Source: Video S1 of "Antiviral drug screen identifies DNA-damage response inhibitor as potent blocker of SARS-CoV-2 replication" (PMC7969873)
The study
The authors screen protein kinase inhibitors for effects on SARS-CoV-2 infection in cultured cells, then test selected compounds in several human cell systems, including cardiomyocytes made from human induced pluripotent stem cells (hiPSC-CMs).

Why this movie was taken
It is the infected, drug-untreated condition of the cardiomyocyte test, to be compared with drug-treated infected cells. Living hiPSC-CMs in culture (replated at 100,000 cells per well) are filmed 3 days after SARS-CoV-2 was added. It is a single grey transmitted-light view (the methods mention bright field for live cells), with no fluorescent marker and black borders at the sides. No clock or scale bar is visible in the frames provided; frame interval and real duration are not stated.

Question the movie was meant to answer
Do the cells in this field beat, and if so, where, how often, and with what coordination between regions?

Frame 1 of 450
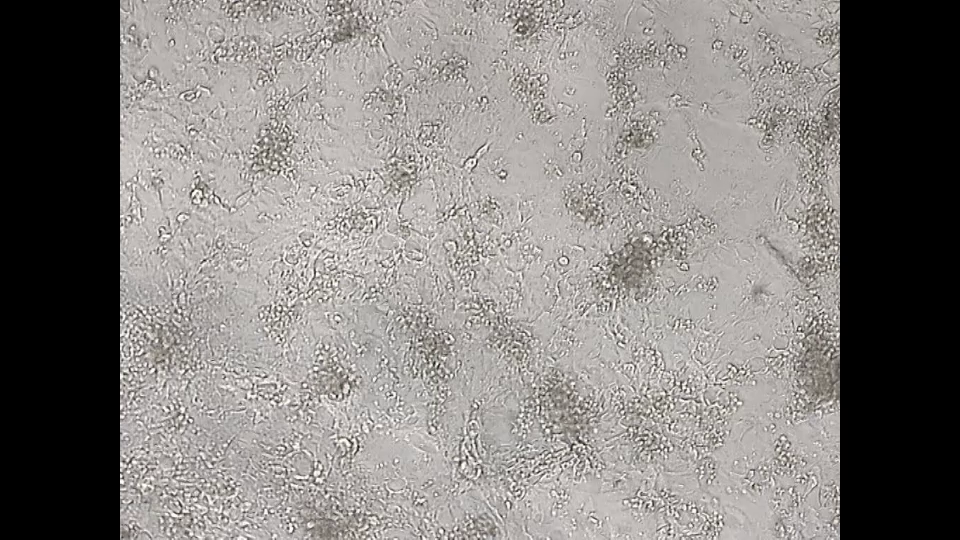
These human iPSC-derived cardiomyocytes normally work as a sheet of small coupled motors. A spontaneous action potential opens L-type calcium channels, calcium entry releases more calcium from the sarcoplasmic reticulum, and the sarcomeres shorten. Gap junctions pass the depolarisation on, so a healthy monolayer usually twitches together, while breaks in the sheet can leave islands beating at their own rhythm or not at all. SARS-CoV-2 enters such cells mainly through ACE2, and other studies report sarcomere breakdown, cell death and loss of beating in the days after infection. The movie asks how much of this contractile network still works at day 3.

The culture is now patchy rather than a continuous sheet: rounded, refractile cells and granular material gather in clusters, some piled thickly enough to block light, separated by thin, flattened or apparently bare areas. Spindle-shaped cells and fine processes still link some clusters and could carry pull or current between them. Rounding and detachment fit viral cytopathic damage, but clumping at replating could look similar, and no uninfected field is shown here. Shape alone does not reveal which cells are alive, infected or even cardiomyocytes, and one still frame cannot show beating; that needs rhythmic, reversible displacement in the coming frames.

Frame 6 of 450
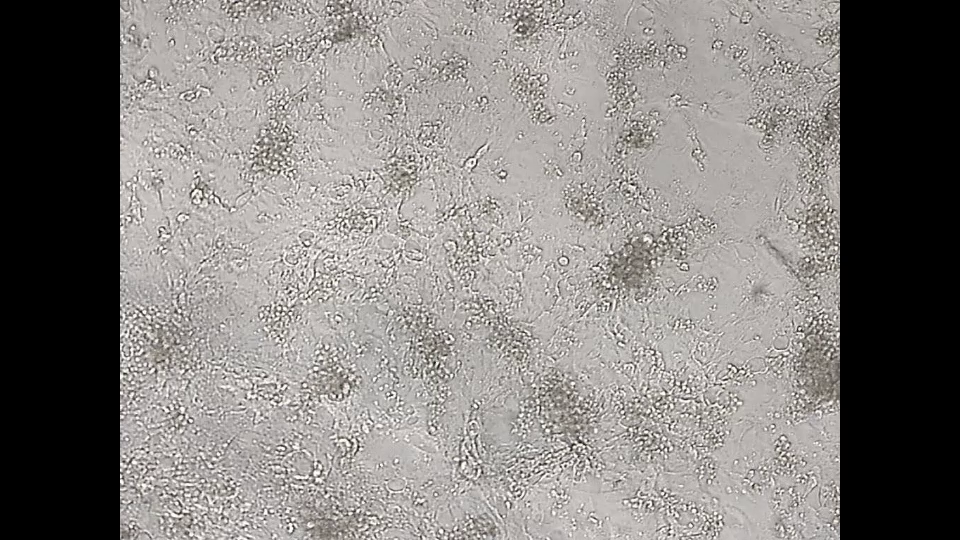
No cluster contracts visibly over these five frames. The dense aggregates, the spindle-shaped cells linking them and the lone rounded cells on the thin areas keep their positions and spacing. Only fine texture alters, no more than image compression would produce, so I do not count it as shortening.

This does not yet mean the cells have stopped beating. Spontaneous rates differ widely between hiPSC-CM cultures: control cells averaged about 9 beats per minute in one study (PMC8791272) and about 15 to 18 in another (PMC8697769), so pauses of several seconds can be normal while the membrane slowly depolarises toward the next action potential. If the movie plays near real time, which is not stated, five frames could fall entirely within one such pause. Quiescence from lost excitability, damaged sarcomeres or cell death would look the same here. Telling these apart needs a stretch long enough to contain several expected beats.

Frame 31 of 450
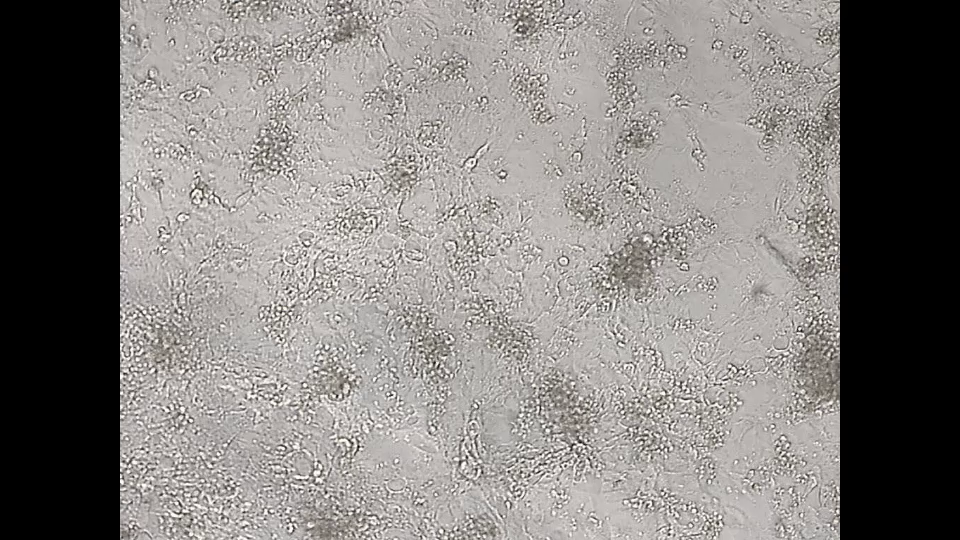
The cardiomyocytes beat. Soon after frame 6 many cells shorten together: the movement is half-developed by about frame 10, peaks near frames 14 to 18, and has largely relaxed by frame 30. Cells move only about half to one tenth-part of a rounded cell's width, and then return, so the beat is easy to miss when frames far apart are compared. The quick rise and slower return fit a calcium transient, released fast from the sarcoplasmic reticulum and cleared more slowly. At 30 frames per second, an assumed rate, the twitch lasts about 0.7 seconds, which is plausible for hiPSC-CMs.

The pull centres on flat-looking cells beside the aggregates: the granular aggregate nearest the lone round cell is drawn toward the thin sheet adjoining it. The crowded, more continuous side of the culture takes part widely, whereas the sparsest side hardly moves. The crowded corner leads, and the strands around the curved process follow about five frames later, which could be conduction or simply slow mechanical pull.

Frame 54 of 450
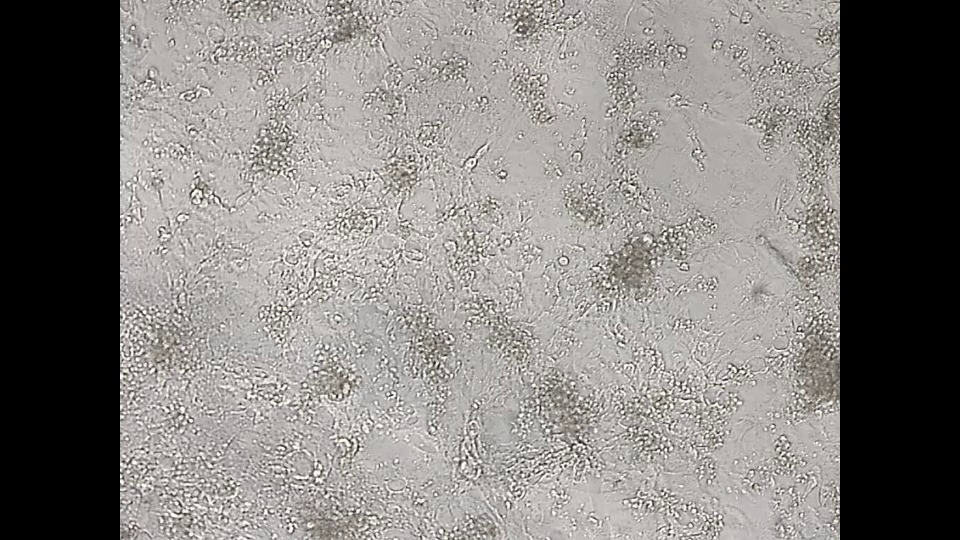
The shared beat is over and most cardiomyocytes rest from frame 31 to 54, with the aggregates back at their relaxed spacing. In this diastolic pause calcium has been pumped back into the sarcoplasmic reticulum, and the pacemaking cells are presumably drifting toward their next threshold.

The rest is not complete. A strip of granular cells and fine strands beside the paired central aggregates shifts and springs back near frame 37, and the isolated, kinked spindle cell on the thin area makes its own small twitch near frame 47. Neither movement spreads to the surrounding sheet. These cells probably have a pacemaker of their own and too little gap-junction contact to drive, or be driven by, the main network. A broken sheet would favour such islands, although poor coupling can also follow from uneven replating. The movements are small but directional and reversible, unlike flicker of texture.

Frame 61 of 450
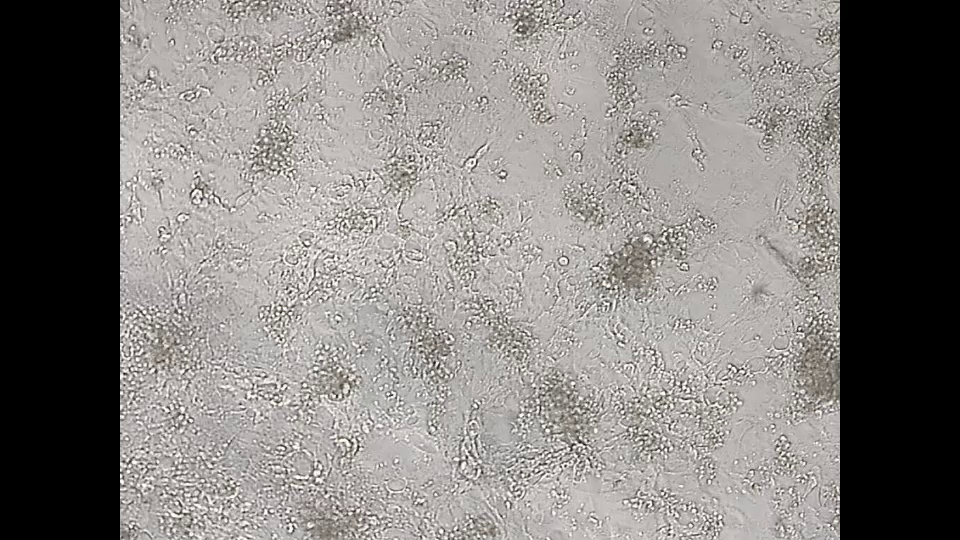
The shared network stays relaxed from frame 54 to 61: the aggregates and the bridging cells between them keep their spacing, as expected between two beats. Only a local rhythm continues. The strip of granular cells beside the paired central aggregates draws aside again, peaking near frame 57, about twenty frames after its previous twitch, and begins to return.

The repeat matters, because it makes a chance shift of a loose cell less likely and suggests a small group with its own regular excitation. At 30 frames per second, an assumed rate, twenty frames is about two thirds of a second. The larger sheet next to it does not follow, so current from this strip apparently fails to bring the neighbouring cells to threshold. The likely reasons are few working gap junctions, or a large resting sheet that drains the current of a few cells.

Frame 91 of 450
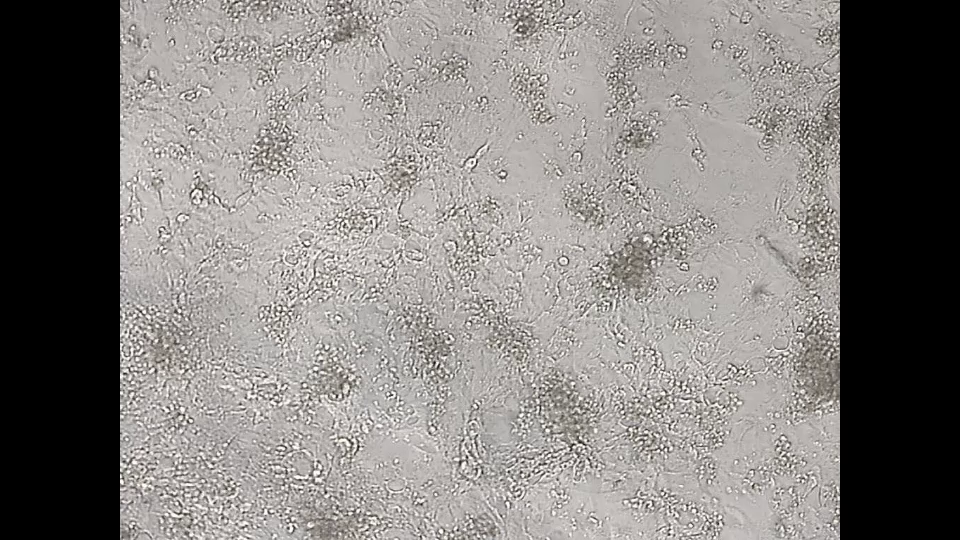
The shared network rests through most of the interval from frame 61 to 91, and the next beat is only starting at its end: the crowded corner of the sheet has begun to draw in at frame 91, while the central aggregates have barely moved.

The islands do not wait for it. The isolated spindle cell twitches near frames 68 and 88, and the strip beside the paired aggregates near frame 77, so the two fire at different times. Their intervals of roughly twenty frames are far shorter than the shared pause. Separate clocks of this kind are expected where groups of excitable cells lose electrical contact, because each group's rate then depends on its own pacemaker currents and calcium cycling. In another study, infected hiPSC-CMs likewise lost coordination between regions, while uninfected fields beat together (PMC8791272). This movie alone cannot show that the virus broke the contact here.

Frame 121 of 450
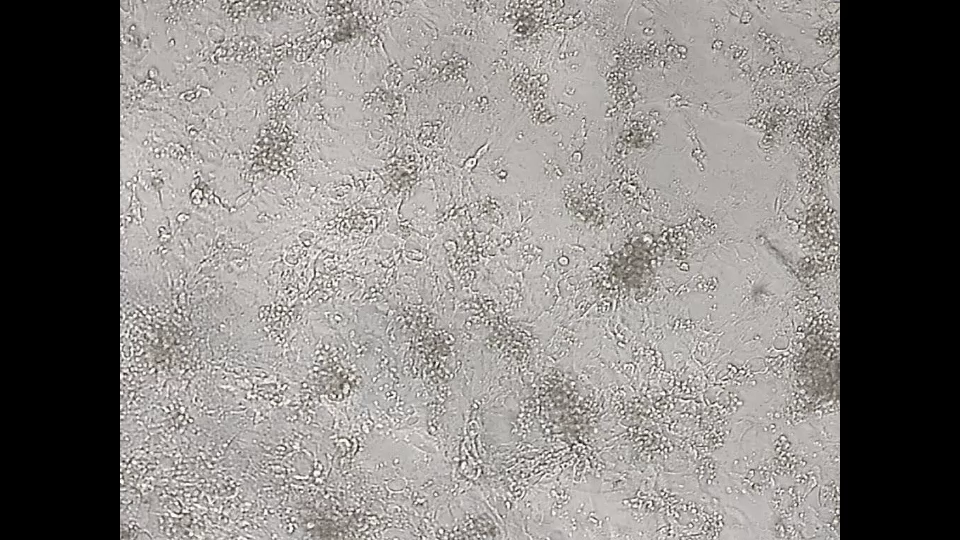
The cardiomyocytes make a second shared beat, half-risen by about frame 93, strongest near frame 98 and largely relaxed by frame 113. It comes about 83 frames after the first. At 30 frames per second, still an assumption, that is 2.8 seconds, or about 22 beats per minute, which is not unusually slow for hiPSC-CMs.

The same cells move in the same directions as before, so a stable group of myocytes is again being excited. The granular aggregate of the central pair is pulled toward the adjoining thin sheet and released, and the elongated cells below the fan-shaped aggregate are tugged. The fan-shaped aggregate itself and the densest aggregate hardly move. The crowded corner again leads and the strands around the curved process trail by about five frames. A repeated order suggests either a fixed pacemaker site and path, or fixed differences in how quickly each part is pulled. Meanwhile the granular strip keeps its faster rhythm, peaking near frames 97 and 118.

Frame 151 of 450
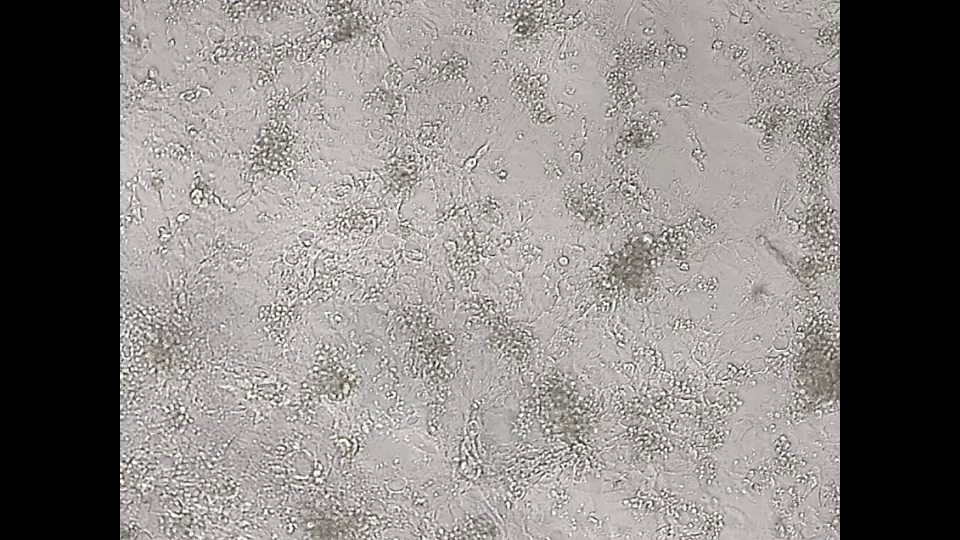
The shared network is relaxed from frame 121 to 151, between beats. The aggregates and flattened cells on the crowded side have returned to the positions they held before the last contraction, so shortening was fully reversed and these myocytes are not locked in contracture.

The local rhythms carry on: the isolated spindle cell shifts and returns near frame 131, and the granular strip beside the central pair near frame 142. Flat cells bridging the central pair and the densest aggregate also show weaker displacements at intervals of about twenty frames. Spontaneous calcium release can also make single myocytes twitch without an action potential, and is an alternative to separate pacemakers here. A calcium dye would distinguish a wave creeping through one cell from a transient that rises everywhere in it at once.

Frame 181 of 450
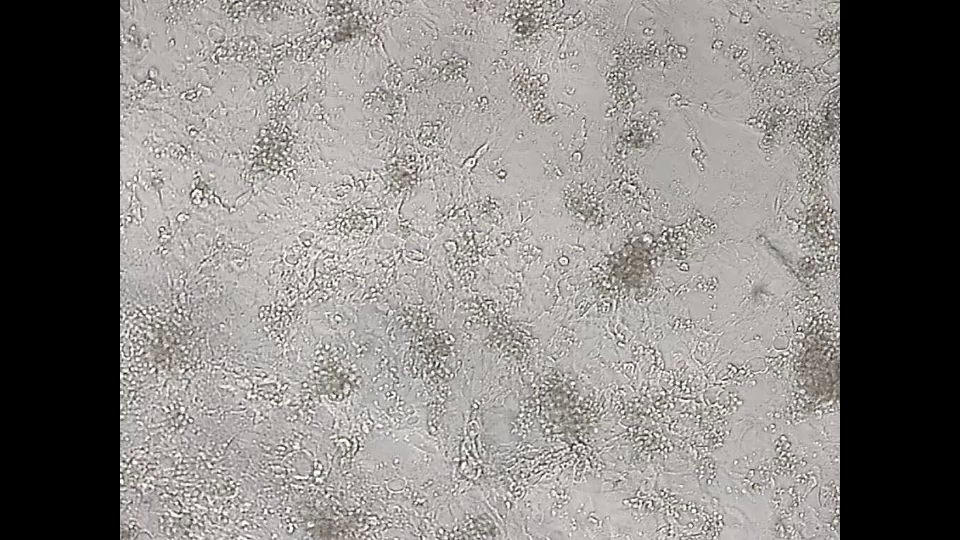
The cardiomyocytes pause, then start a third shared beat late in the interval: the movement is half-developed at about frame 175 and near its peak at frame 180 to 181. About 82 frames separate it from the second beat, almost the same as the previous gap, so the slow rhythm is regular and probably comes from one dominant pacemaker.

Before this, the isolated spindle cell twitches alone near frame 157, shifting by about a tenth of a rounded cell's width toward its kinked end, while the sheet is still resting. The strip beside the central pair follows its own schedule near frame 163. Beats and local twitches thus coexist in the same field. No cell visibly rounds up, blebs or detaches in these seconds, so the broken layout was reached before filming. What the movie tests is how the surviving contractile network works within it.

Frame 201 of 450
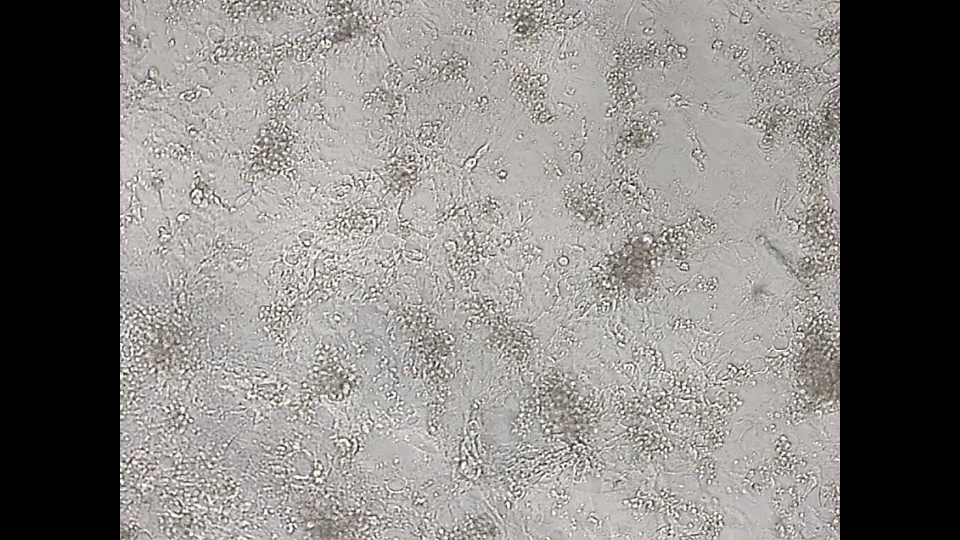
The third shared beat relaxes: from frame 181 the sheet springs back, is half-returned by about frame 189 and is at rest by about frame 195. The central granular aggregate moves away from the thin sheet that had drawn it in. Recoil of this kind needs calcium to be cleared from the sarcomeres and elastic tension to be stored in the attachments, so both still function in the cells that beat.

The dense clumps are not the main motors. The densest aggregate and the fan-shaped one barely shift, while spread cells and looser granular bands make most of the movement. Clump myocytes may be dead, poorly anchored or stacked so that shortening does not displace them in this view. The spread cells, being attached to the substrate and to neighbours, can turn shortening into visible pull. The weak movement on the sparsest side could be passive drag.

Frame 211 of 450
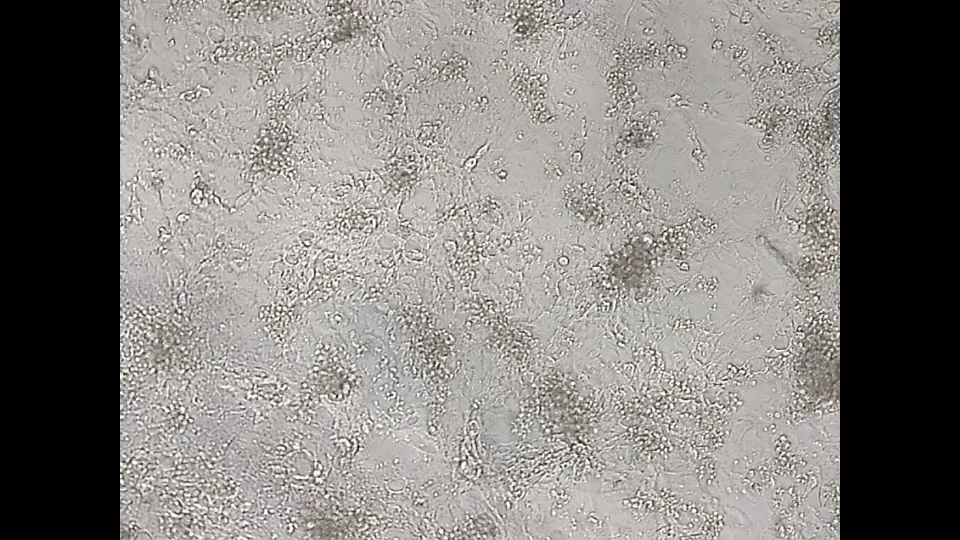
The shared network is at rest from frame 201 to 211, while two separate islands twitch close together: the granular strip beside the central pair peaks near frame 204 and the isolated spindle cell near frame 207. Earlier they fired well apart, so this nearness is probably their independent rhythms drifting past each other, with no common trigger.

The elongated cells fanning out from one aggregate are relaxed now. During the shared beats they were pulled along with the rest and drew toward a point between them, so the fan can carry contractile force. Some of these cells are probably myocytes, although non-muscle cells tugged by neighbours would look similar. The radial arrangement itself need not come from beating: slow actomyosin traction over hours to days can produce it in many cell types.

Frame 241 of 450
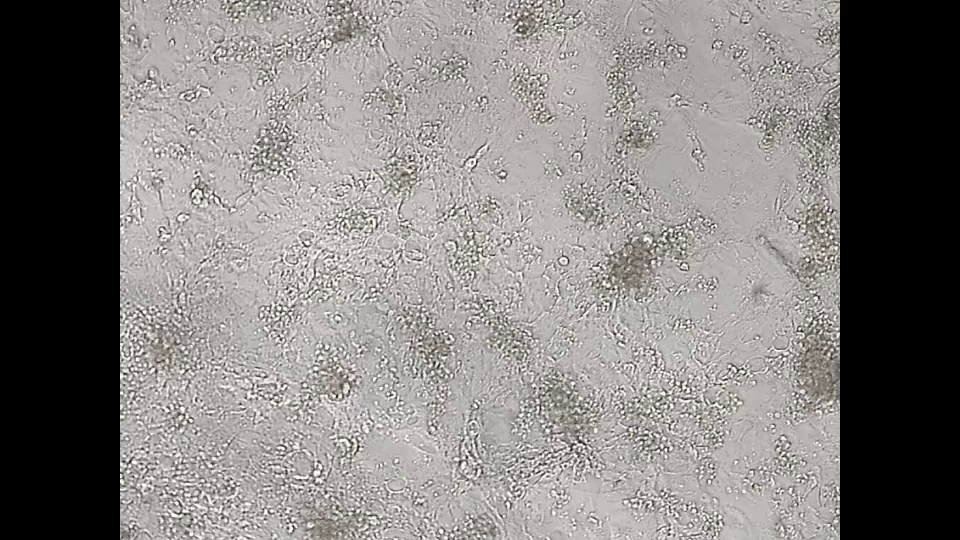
The shared network stays relaxed from frame 211 to 241, in the middle of its pause, and the large aggregates keep their spacing. The fast islands continue: the granular strip twitches near frame 228 and the isolated spindle cell near frame 232, each roughly 24 to 25 frames after its previous one.

A slow sheet containing faster islands raises the question of why the fastest pacemaker does not capture everything, as it would in a well-coupled cardiac sheet. One explanation is electrical loading. A few cells must charge a much larger neighbouring area, and where gap junctions are sparse, or the neighbours are injured or non-excitable, the current fails to reach threshold. That is a guess: the frames report movement and not voltage. A voltage or calcium dye would show whether excitation stops at the edge of each island.

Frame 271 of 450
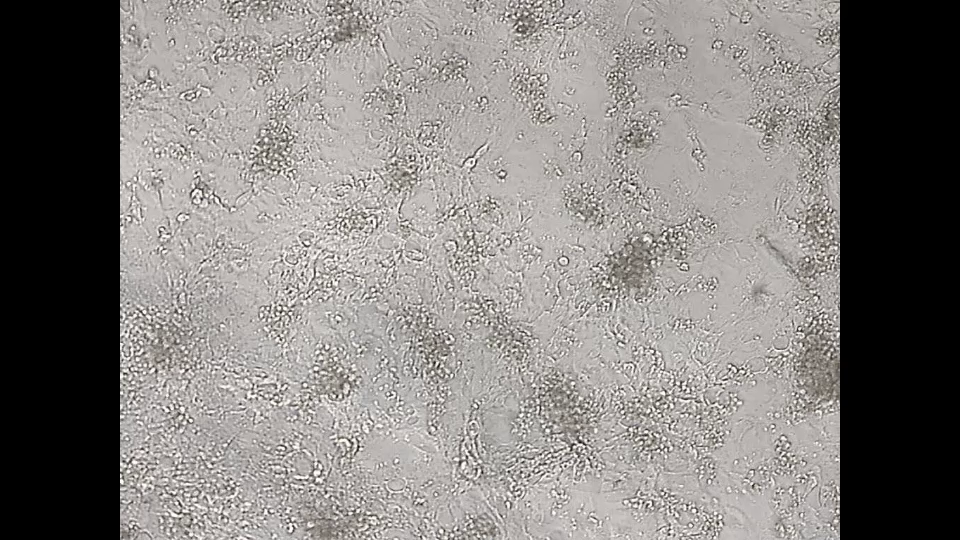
The cardiomyocytes make a fourth shared beat. After resting to about frame 252 they shorten, reach half of the movement near frame 257 and peak near frame 262. By frame 271 they are about halfway through relaxation. The gap from the third beat is again about 82 frames, so the slow rhythm varies by only a frame or two.

The crowded corner starts first, near frame 253 to 254, then the central granular aggregate near frame 257, and the strands around the curved process last, near frame 260. The whole delay is about seven frames, or roughly a quarter of a second at the assumed 30 frames per second. If this is conduction, it is probably slow and indirect, as expected when a wave must pass through narrow bridges of surviving cells. Part of it may be mechanical, because soft, unanchored cells can lag behind the myocytes that pull them.

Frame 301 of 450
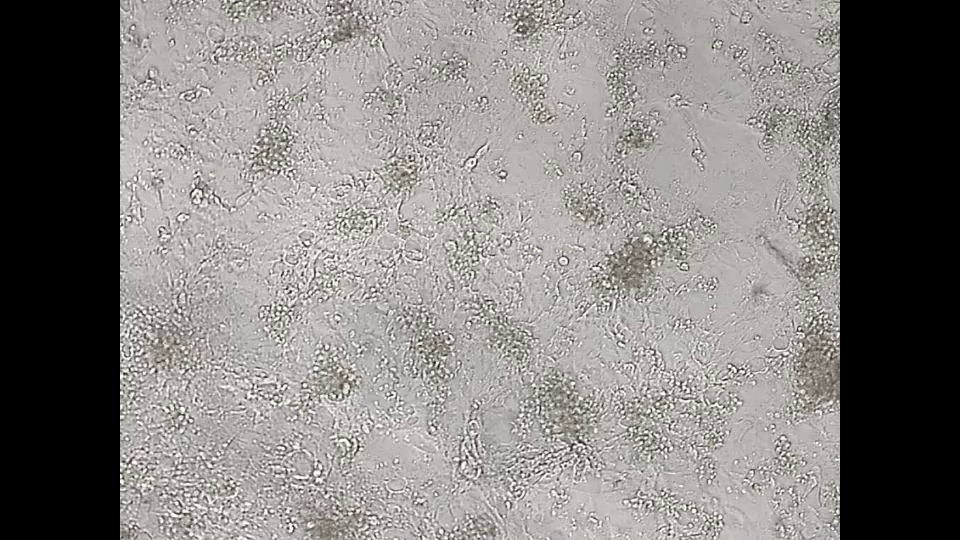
The fourth shared beat finishes relaxing within about the first five frames after 271, and the network then rests to frame 301. The isolated spindle cell makes a strong twitch near frame 294 and the granular strip beside the central pair one near frame 283, again out of step with each other and with the sheet.

Beating at day 3 shows that a substantial part of this network has escaped complete failure: some myocytes still fire, release calcium and shorten. Infection is often patchy, and in another study only about a third of hiPSC-CMs were infected, with beating reduced in some regions and near normal in others (PMC8791272). Uneven injury of that sort could leave active and idle patches side by side here. The presence of beating cannot identify which file this is, since berzosertib inhibits ATR, a DNA-damage-response kinase, and would probably act by limiting viral damage over the preceding days.

